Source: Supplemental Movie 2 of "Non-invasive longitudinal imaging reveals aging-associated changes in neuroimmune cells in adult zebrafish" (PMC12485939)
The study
The authors designed a 3D-printed chamber that holds an intubated, tricaine-anaesthetised adult zebrafish upright, and use multiphoton microscopy through intact skin and skull to film neuroimmune cells in fish of different ages.

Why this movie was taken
It tests whether single cells can be followed live in a young adult. Fish are unpigmented Casper carrying mpeg1:eGFP, which marks phagocytic immune cells (not only microglia), and kdrl:mCherry (vessels). One greyscale channel is shown, presumably eGFP. Top panel: telencephalon (TE); bottom: optic tectum (OT). Each panel has its own clock, apparently min:s: TE 00:00 to 12:28, OT 00:00 to 10:46. Scale bars 50 µm, drawn at different lengths, so magnifications differ. Breathing can cause jitter or drift.

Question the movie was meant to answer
What do the shapes, processes and cell-body positions of mpeg1:eGFP-positive cells do over minutes in these two brain regions?

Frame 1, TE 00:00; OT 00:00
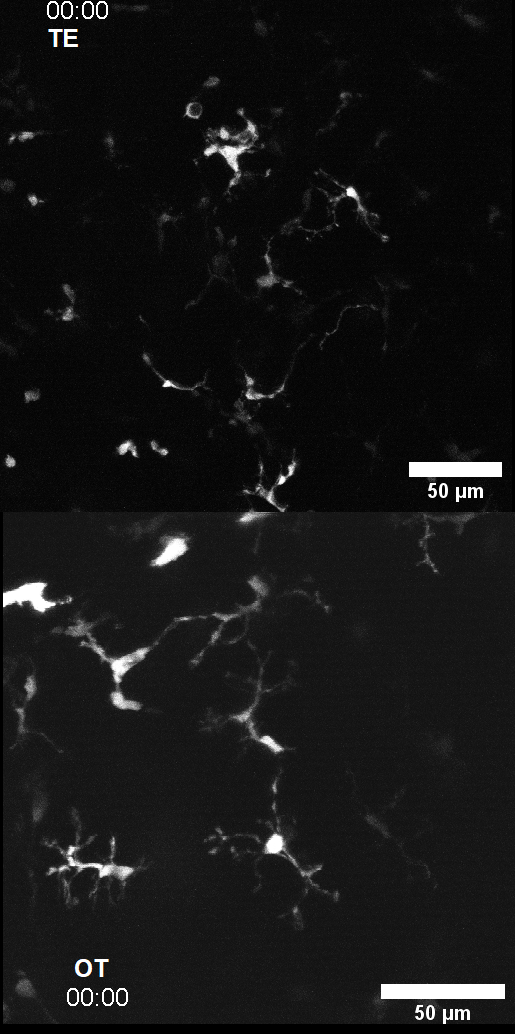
The brain's resident phagocytes are at work here under anaesthesia, in an intact adult zebrafish. Microglia normally hold a small soma fairly still while actin-driven branches extend and retract, sampling neurons, synapses and vessels; contact with debris or damage can turn that sampling into directed extension, engulfment or migration. The mpeg1:eGFP reporter fills their cytoplasm but also marks other macrophages and, in adult zebrafish, some B-lineage cells, so shape must help with identity. The experiment asks which parts of these cells move over minutes, and whether telencephalon and tectum differ.

At the start, both regions hold well-spaced ramified cells, most likely microglia in a surveying state. In the tectum, branches reach tens of micrometres from the soma, split into finer twigs and sometimes end in swellings; some approach neighbouring cells, though a projection or single plane cannot prove contact. The telencephalon is more mixed: thin, sparsely branched cells lie among a thick, clumped cell, a small ring-shaped profile (perhaps a rounded cell or a phagocytic vacuole) and compact, branchless bodies. Those bodies, like the very bright stout cells in the tectum, could be macrophages, other leukocytes or microglia cut by the focal plane. Motility remains to be seen.

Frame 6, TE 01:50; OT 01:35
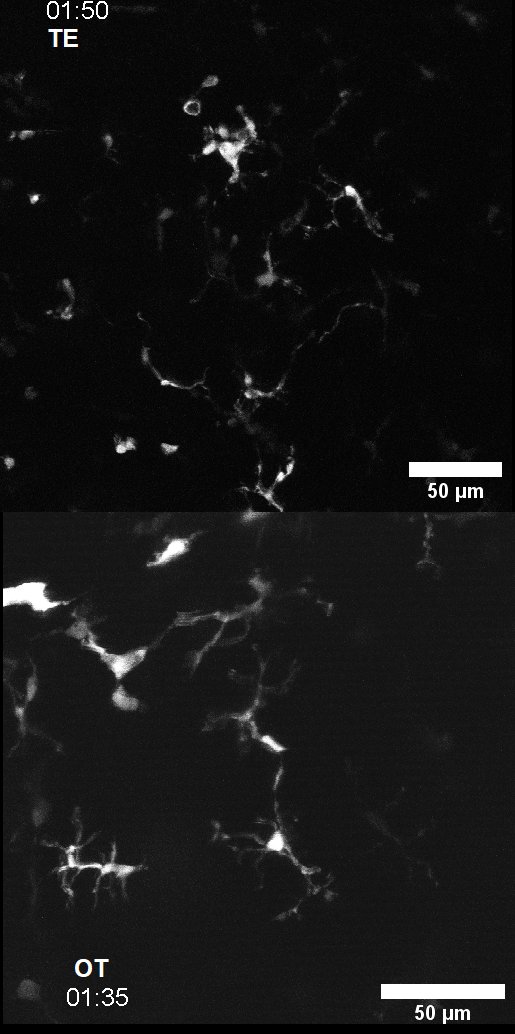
The ramified cells in both regions behave as surveying microglia: their somata hold position while their fine branches remodel within tens of seconds. In the tectum, the lower bright-bodied cell loses a swollen branch ending and comes to carry a thin, bent twig there, as its other terminals rearrange. Such turnover probably reflects local actin assembly and disassembly, letting a fixed cell sample new tissue.

The stout tectal cell at the margin replaces a beaded tip with a fine pointed process that persists, so it is also probing without visibly migrating. In the telencephalon, one of two neighbouring branchless bodies repeatedly lengthens and rounds up and moves about 6 µm away from its partner, mostly in the second half of the interval. That looks amoeboid, favouring a motile leukocyte or macrophage over a microglial soma cut by the focal plane.

The fading link between two tectal cells coincides with slight motion and defocus, so it does not establish retraction.

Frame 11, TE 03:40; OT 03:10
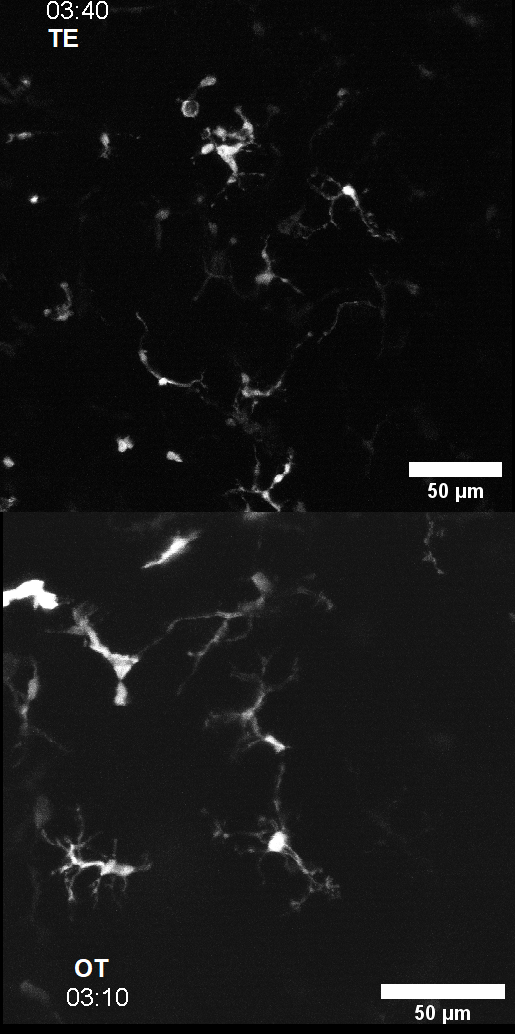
The ramified cells in both regions keep surveying from fixed positions, and the tectal cells now show that broad surfaces are reshaped along with fine twigs. The triangular tectal cell narrows its broad lower lobe from about 10 to 6 µm wide, leaving a compact stalk, and draws in the corner that faces the upper branched cell by about 4 µm. Its opposite end spreads a thin, dim sheet that keeps curling and refolding, like a ruffling lamella. A dark hollow appears within its body midway, then becomes less distinct; it could be a vacuole, the nucleus or a gap between folds, so it does not establish engulfment.

The stout marginal cell withdraws its pointed process over roughly a minute and replaces it with blunt lobes, while its body stays put. Probably actin is being redeployed from a narrow protrusion to broader ones. The other stout tectal cell slims and stretches from about 20 to 25 µm, drawing out a tapered tail. The faint link between the two upper tectal cells remains traceable, which supports not calling its earlier fading a retraction.

In the telencephalon, the motile branchless body creeps about 3 µm farther from its partner, alternately rounding and elongating. The partner changes shape in place, so motility differs even between these neighbours.

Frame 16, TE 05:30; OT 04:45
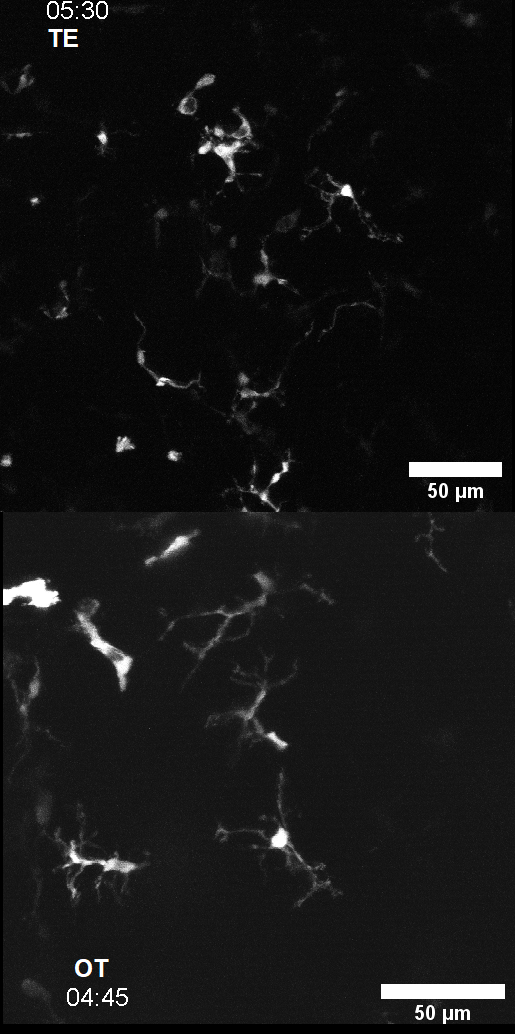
The tectal microglia are now remodelling whole branches as well as fine twigs, and the link between the two upper cells opens from both sides. The triangular cell first pulls in the corner that faced its neighbour, leaving a gap of a few micrometres by 03:48. The neighbour's process then shortens, mostly between 04:07 and 04:45, and its tip ends up roughly 14 µm away. The parent cell's other branches stay clear, so this looks like genuine retraction. It is faster than the roughly 4 to 8 µm/min reported for retracting processes of larval zebrafish microglia (PMC9674339), however, so a tilt out of focus may contribute.

The triangular cell, meanwhile, becomes spindle-like. It loses side projections, its narrow neck broadens until the lower lobe merges into a tapered stalk, and the curling sheet at its opposite end gathers into a round, dim-centred swelling that persists. The dark hollow in its body returns and elongates; a nucleus or vacuole is now likelier than a passing fold. The swelling could be a phagocytic cup, but no target is visible. Cytoplasm is probably being redistributed without clear migration.

In the telencephalon, the motile branchless body elongates and rounds up again but barely advances, so its movement is intermittent. The bridge from the ring-shaped profile to the adjoining small body brightens, suggesting two parts of one cell.

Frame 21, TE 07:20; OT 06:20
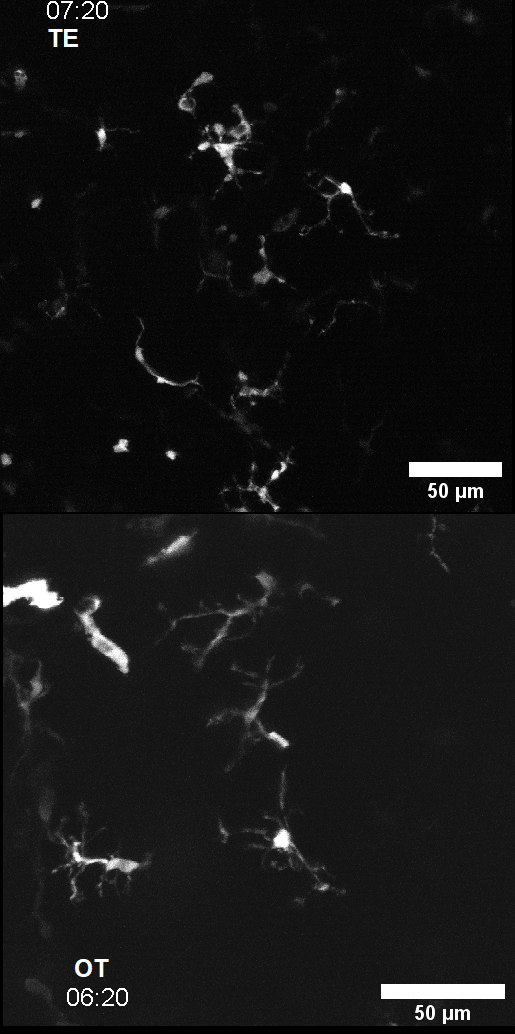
The tectal cell that had become spindle-shaped now withdraws its trailing stalk, so its remodelling continues as contraction at one end. The lower point blunts between about 05:04 and 05:23, and the cell ends as a smooth rod roughly 7 µm shorter there. Its opposite end stays put, which argues against migration; local actomyosin contraction is a likely cause. The dim-centred swelling there remains, with a brighter rim on one side. It resembles a cup or vacuole, but no cargo is visible.

The upper branched tectal cell thickens a short side twig, already present at 04:45, near the end of its lower branch; the twig brightens from about 05:23 while the branch tip beyond it thins, as if material is being moved from one tip to the other. Patchy fading in the lower bright-bodied cell's arms may partly be defocus, so it is not secure pruning.

In the telencephalon, both neighbouring branchless bodies lengthen, lobe and round up with little net travel, as though probing in place. The ring-shaped profile stays joined to the adjoining body by a thin bridge, strengthening the case for one cell.

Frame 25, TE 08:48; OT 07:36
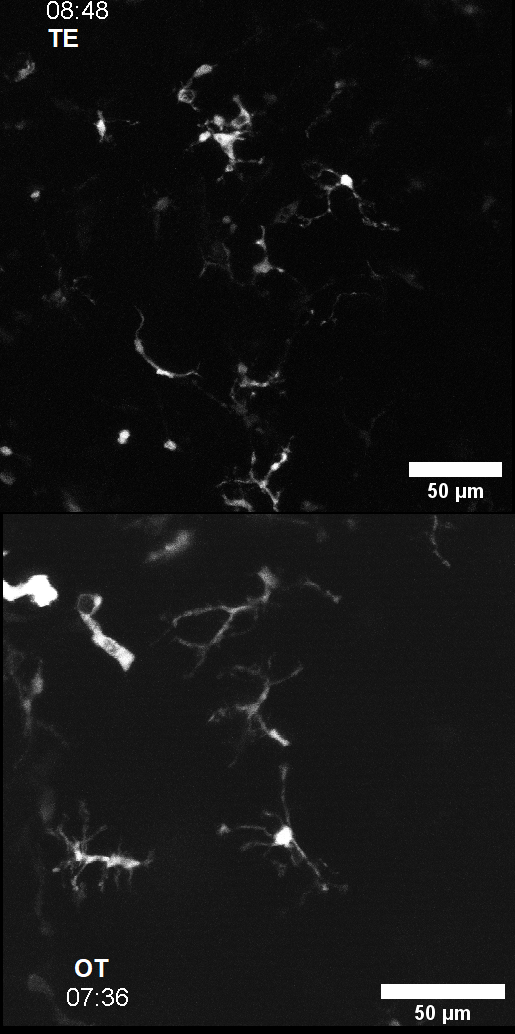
The tectal rod-shaped cell turns its dim-centred swelling into a clear ring, so an internal compartment now looks likelier than an open cup. The rim is incomplete at first, then a thin, nearly continuous wall 7 to 8 µm across surrounds a dark centre by 07:17 and remains at 07:36. A large phagosome or vacuole would exclude cytoplasmic eGFP this way, but unlabelled cargo is invisible, and a cup seen end-on or a focus change could look similar. The rod's lower end also begins to flare on the side facing the upper branched cell.

The upper branched cell keeps its side twig, which arcs toward the cell's neighbouring branch tip and nearly outlines a loop; sampling from two sides is plausible. From that same tip a faint thread now reaches partway back toward the rod. The lower bright-bodied cell's upward arm is again traceable to the soma, favouring defocus over pruning.

In the telencephalon, the partner of the motile branchless body spreads into three short limbs, extends one as a thin tail, then draws it in by 08:48, while the motile body stays compact with brief spikes. The whole field shifts by about 5 µm meanwhile, which explains most of their displacement; this is probing in place.

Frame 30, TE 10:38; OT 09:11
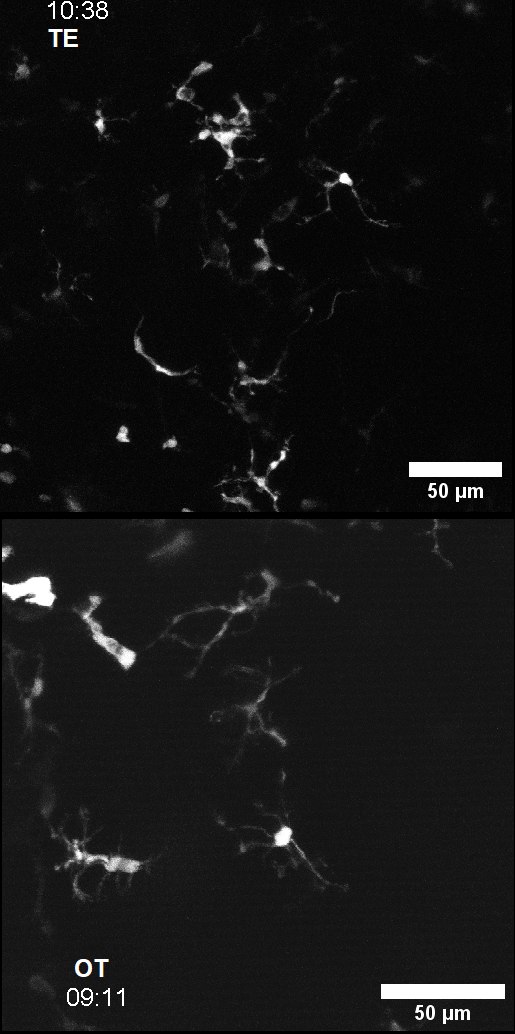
The tectal rod-shaped cell dismantles the ring at its end, which argues against a stable internal compartment. The thin wall surrounds its dark centre until about 08:33, fades over the next 20 to 40 seconds and is gone by 09:11, leaving a solid knob where the ring's thicker side was. The ring never travels toward the soma. A cup that closed on nothing and withdrew would do this: in larval zebrafish about 40% of microglial phagocytic cups abort (PMC9674339). A collapsing vacuole or a wall tilting out of focus remains possible.

The upper branched cell meanwhile carries its thin process back across the gap, spanning it faintly to the rod's flared lower corner by about 08:14 to 08:33. If the earlier retraction was real, the cell is resampling the same territory. The middle tectal cell curls one branch tip into a loop about 5 µm across, probably local probing.

In the telencephalon, the ring-shaped cell extends thin side processes on two sides, so it can branch. A small branchless body fades from view by 09:54, but a nearby elongated cell fades too, so a local shift in depth is likelier than migration. The two neighbouring bodies keep changing shape with little travel.

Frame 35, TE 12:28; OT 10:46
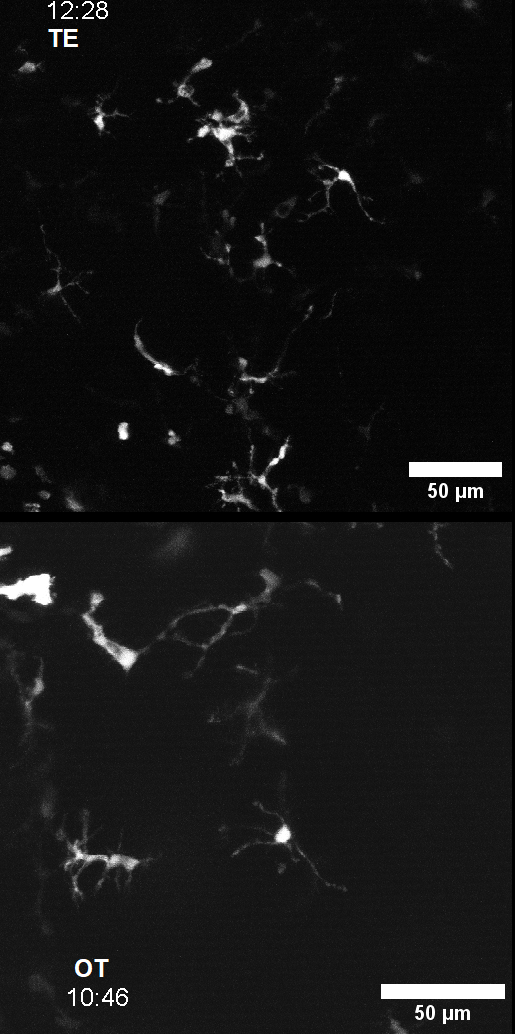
The upper branched tectal microglia consolidates its return to the territory it had left: the thin process that already reached the former rod grows brighter and thicker, most of all where it meets that neighbour's lower end at 10:46. The neighbour continues to flare there, its end broadening from about 7.5 to 8 µm as its shaft thins to about 4 µm. Mutual contact followed by redistribution of cytoplasm is plausible, but overlap in depth could look the same. Together with the earlier shortening, this suggests repeated sampling rather than permanent withdrawal.

The lower bright-bodied cell converts a stubby, swollen side branch into a thin one about 5 µm longer, while its soma stays put. The lower-left cell opens its curled branch end. The middle tectal cell's small loop is no longer visible, but the whole cell dims steadily, so defocus may account for it.

In the telencephalon, the ring-shaped cell lengthens one of its side processes to roughly 10 µm. A cell near the field's edge sharpens into a small soma with several thin branches, more probably arriving in focus than newly ramifying. The two branchless neighbours still lobe and compact with little travel. Over about 11 to 12 minutes, then, ramified cells in both regions remodel branches around largely fixed somata.

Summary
Microglia and related phagocytes, labelled by mpeg1:eGFP, survey the living brain by reshaping actin-supported processes while their somata hold position. Most ramified cells here fit that pattern from 00:00 to the end. In the tectum, one triangular cell changed most. It narrowed by 03:10, lost its stalk to become a rod by 06:20, formed a ring 7 to 8 µm across at one end (clear 07:17 to 08:33), dismantled it by 09:11, and from 07:36 flared its other end into an angular foot. The link to the upper branched cell opened by 03:48 as the triangular cell drew in its corner; the branched cell's process then shortened by about 04:45, spanned the gap again by about 08:14 to 08:33, and thickened until it appeared to meet the foot at 10:46.

In the telencephalon, two branchless bodies were amoeboid in shape. One moved about 10 µm from its partner by 03:40, after which both deformed with little net travel. They are probably leukocytes or macrophages. Tissue drift and focus changes account for some fading and displacement.

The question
The movie answers partly. Over 11 to 12 minutes, ramified cells in both regions extend, retract and bend processes while their somata keep their places relative to neighbours; the whole field drifts by about 10 µm in the telencephalon and 4 µm in the tectum. Comparing tectum 00:00, 03:10, 07:36 and 10:46 shows branch turnover and the triangular cell's reshaping around a roughly fixed position. Telencephalon 00:00 and 03:40 show the clearest movement of a body, by a branchless cell; 07:20 and 12:28 show it keeping its distance from its partner.

The movie does not establish a regional difference: cells are few, magnification and clocks differ, and focus varies. Nor does it settle which cells are microglia, or whether any contact or engulfment occurred. Anaesthesia is a further limit: in mice, anaesthetics alter microglial process length and branching (PMC6513965).

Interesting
1. The rod-shaped tectal cell's ring was transient (clear 07:17 to 08:33, gone by 09:11) and never travelled to the soma. It could be a phagocytic or macropinocytic cup that withdrew, as about 40% of phagocytic cups do in larval zebrafish microglia (PMC9674339), or a collapsing vacuole. I am confident of the ring, not its function. Fast z-stacks with an actin or PI3P reporter and labelled debris would test this.

2. Two telencephalic cells on the same side, thick or faint at 00:00 and 03:40, carry several thin branches at 12:28. Their somata sharpen as well and nearby cells fade, so arrival in focus is likelier than ramification within minutes. Volumetric imaging with a reference structure, such as the vessels, would separate these.

3. The upper branched tectal cell's process returned to the same neighbour it had apparently left. Cells may resample shared boundaries, perhaps through contact cues or purinergic signals. Confidence is moderate for the return, low for contact. Two-colour mosaic labelling and longer z-stacks, with P2Y12 inhibition, would test it.

